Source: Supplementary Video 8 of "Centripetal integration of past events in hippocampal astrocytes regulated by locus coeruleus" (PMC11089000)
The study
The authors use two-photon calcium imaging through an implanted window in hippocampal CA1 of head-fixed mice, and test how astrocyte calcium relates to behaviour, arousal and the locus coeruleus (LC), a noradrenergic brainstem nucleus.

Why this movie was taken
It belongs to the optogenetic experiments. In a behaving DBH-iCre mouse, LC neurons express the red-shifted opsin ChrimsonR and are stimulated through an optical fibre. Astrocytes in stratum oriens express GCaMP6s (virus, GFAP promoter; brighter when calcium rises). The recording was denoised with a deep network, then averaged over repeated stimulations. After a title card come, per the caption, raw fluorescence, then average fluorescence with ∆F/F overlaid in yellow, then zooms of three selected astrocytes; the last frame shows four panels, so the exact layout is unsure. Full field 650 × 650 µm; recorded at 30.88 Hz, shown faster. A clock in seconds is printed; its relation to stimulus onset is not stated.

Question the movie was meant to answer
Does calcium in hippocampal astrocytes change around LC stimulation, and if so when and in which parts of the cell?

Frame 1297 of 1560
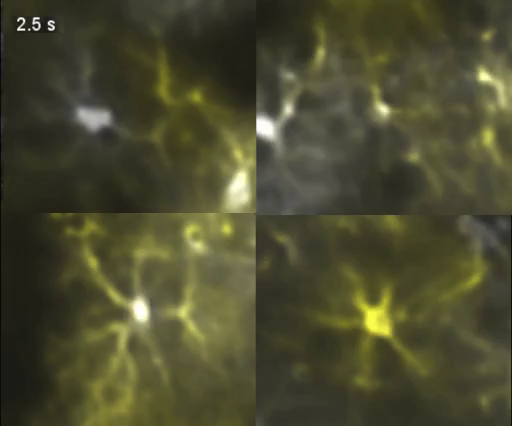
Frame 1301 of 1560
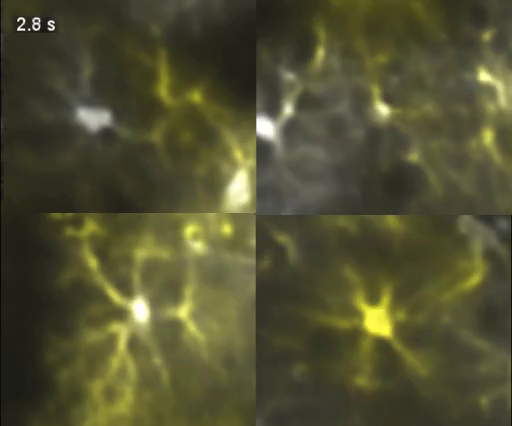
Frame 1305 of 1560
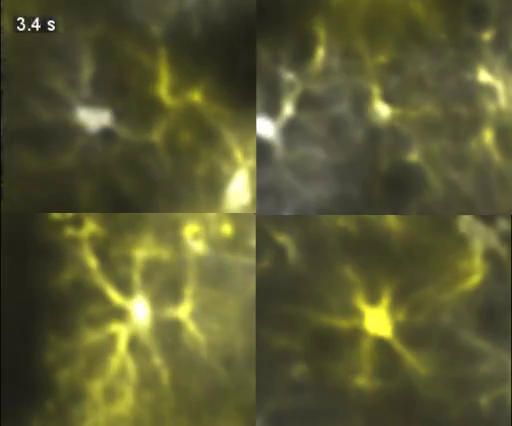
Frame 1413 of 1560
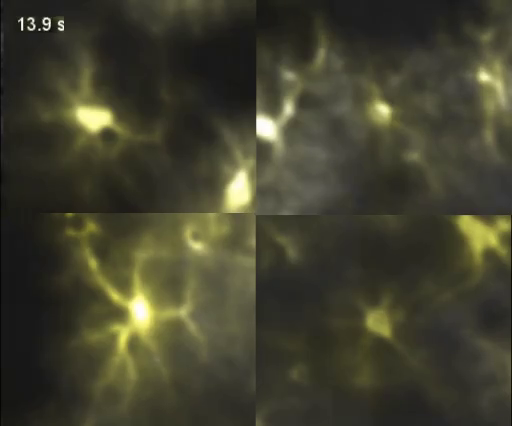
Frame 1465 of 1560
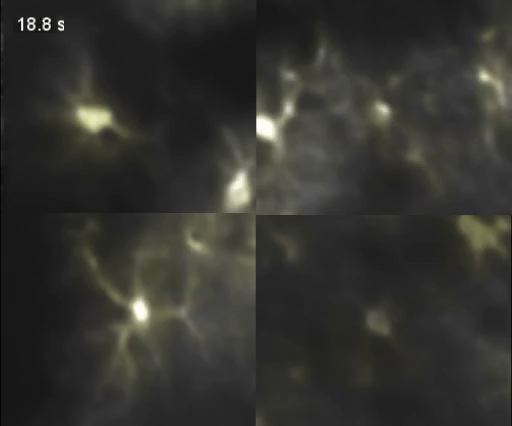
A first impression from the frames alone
Calcium skips a proximal arm segment: fork and soma rim respond before the stretch that joins them. Seen: at 2.5-2.8 s the outer fork and other arms carry strong ∆F/F while the short segment next to the soma stays nearly grey; at 3.4 s it is lit from the fork end only, and by 5.7 s it is filled. My earlier reading put its half-rise after that of the soma rim. The other trunks do not show this gap. Inference: calcium does not simply travel along this arm into the soma. Release may be local, with a stretch that is poor in endoplasmic reticulum or IP3 receptors, or strongly buffered. A dark sliver lies between soma and segment at 2.5 s, so a small shift of the bright soma could produce part of the lag.

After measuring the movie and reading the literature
One astrocyte arm fills last beside the soma
In one hippocampal astrocyte, calcium rises first at a side fork and, in 8 of 8 measured events, passes fixed levels in the cell body slightly before the short stretch joining them, but the lag is shorter than the sampling step and an image artefact beside the cell body exaggerates its look.

The tests that would settle this could not be run: raw undenoised traces, an unsaturated soma and a calcium-independent marker are not in the files. I measured one cell.

An astrocyte in stratum oriens has a short right-hand arm ending in a fork. The first reader saw fork and soma rim respond before the stretch between them.

The fork does lead. In the averaged movie the 100% ∆F/F time moves inwards from 2.15 s at the fork to 3.09 s at 6 px from the soma centre. In Supplementary Video 7, which shows single events of the same cell, unclipped half-rise puts the fork before the middle of the segment in 8 of 8 events. Inward filling is the paper's own result (Fig. 7).

The order of soma and segment is less certain. At 30, 50 and 75% ∆F/F the segment 8.6 µm out follows the soma centre in 8 of 8 events, by 0.5-0.6 s on average. That is shorter than the 0.97 s between kept frames, and the average movie disagrees at 50% ∆F/F, where a point 8 px out leads the soma flank (2.23 against about 2.4 s). A fixed level also favours whichever part responds more strongly, and the soma saturates, so its true half-rise is unknown.

The picture exaggerates the gap. Soma and rim clip, making half-rise early. A dark crescent at the soma edge falls to 13 counts, below the darkest 0.01% of the frame, which cannot be calcium. Such dips occur beside 6 of 51 bright spots during the rise and none in a control window. I first thought this explained everything. It does not: the lag persists where the dip is nearly gone (F/F0 0.93), deeper dips do not bring longer lags at the trough (Spearman -0.5 to -0.6, n=8), and unclipped half-rise shows a near-soma reversal in 6 of 6 usable events. The dip's source is unknown; Video 6 does not implicate the denoiser.

The claim that other trunks lack the pattern is not right. At 50% ∆F/F three other arms lag the soma by 0.2-0.3 s in 7 of 8 events each; the upper-left arm does not (0.00 s). The right arm lags most.

The simplest reading, an inference, is that calcium reaches the soma through an earlier arm and the right neck fills late. Supplementary Fig. S10 already shows arms of one astrocyte arriving at different times, and PMC11649242 describes somatic threshold and outward spread. A receptor-poor or buffered stretch is untested, and the stretch ends with a large response.

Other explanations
1. Pure artefact (clipping plus dip), about 30%. For: dip sits on the trough; rim clips; the reversal in the main movie at 50% ∆F/F is confined to 3-6 px. Against: the lag persists at 8.6 µm, where mean F/F0 is 0.93, in 8/8 events; deeper dips do not go with longer lags (Spearman at 5 px -0.60 to -0.52, p 0.12-0.18; at 9 px 0.21 to 0.24, p 0.57-0.61; n=8); unclipped half-rise shows a near-soma reversal in 6/6. I first favoured this rival and have lowered it.
2. Local release in the soma with a stretch poor in ER or IP3 receptors, or strongly buffered, about 10%. For: the order itself. Against: no marker; the stretch ends with a large response (F0 62 to 232 counts).
3. Segment partly out of focus or belonging to another process, about 5%. For: dimmest part at baseline (F0 62 against 84 at the fork). Not testable in one plane.
4. Lateral soma movement: not supported (shift about 0.1 px). Axial movement not excluded.

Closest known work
Nearest: PMC11089000 (source, opened). Same movie; Fig. S10 shows arms of one astrocyte reaching the soma at different times, with all listed routes leading it. Different here: one arm's proximal stretch follows the soma centre. PMC11649242 (opened in passages): arbor domains first, soma beyond about 23% of arbor, then outward spread, IP3R2-dependent; this would allow soma before a late neck, but no single-arm order was seen in the passages read; cortex, sensory stimulus. PMC10278990 (opened in passages): distal processes then soma during locomotion, cortex. PMC7758506 (opened in passages): heterogeneous subcellular responses, vascular endfeet. Left as new: the late proximal stretch of one arm in one cell.

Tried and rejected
Artefact as the whole answer: my first reading, weakened by 8/8 events at three thresholds and by no positive depth-lag link at the trough. Lateral drift: too small. Half-rise on the overlay: biased by clipping. Denoiser as proven cause of the dip: Video 6 showed no comparable dip beside bright spots (denoised 0.78-0.91). Half-rise against an unclipped soma: not possible, the soma clips in every event. Literature search on denoising undershoot: nothing relevant.

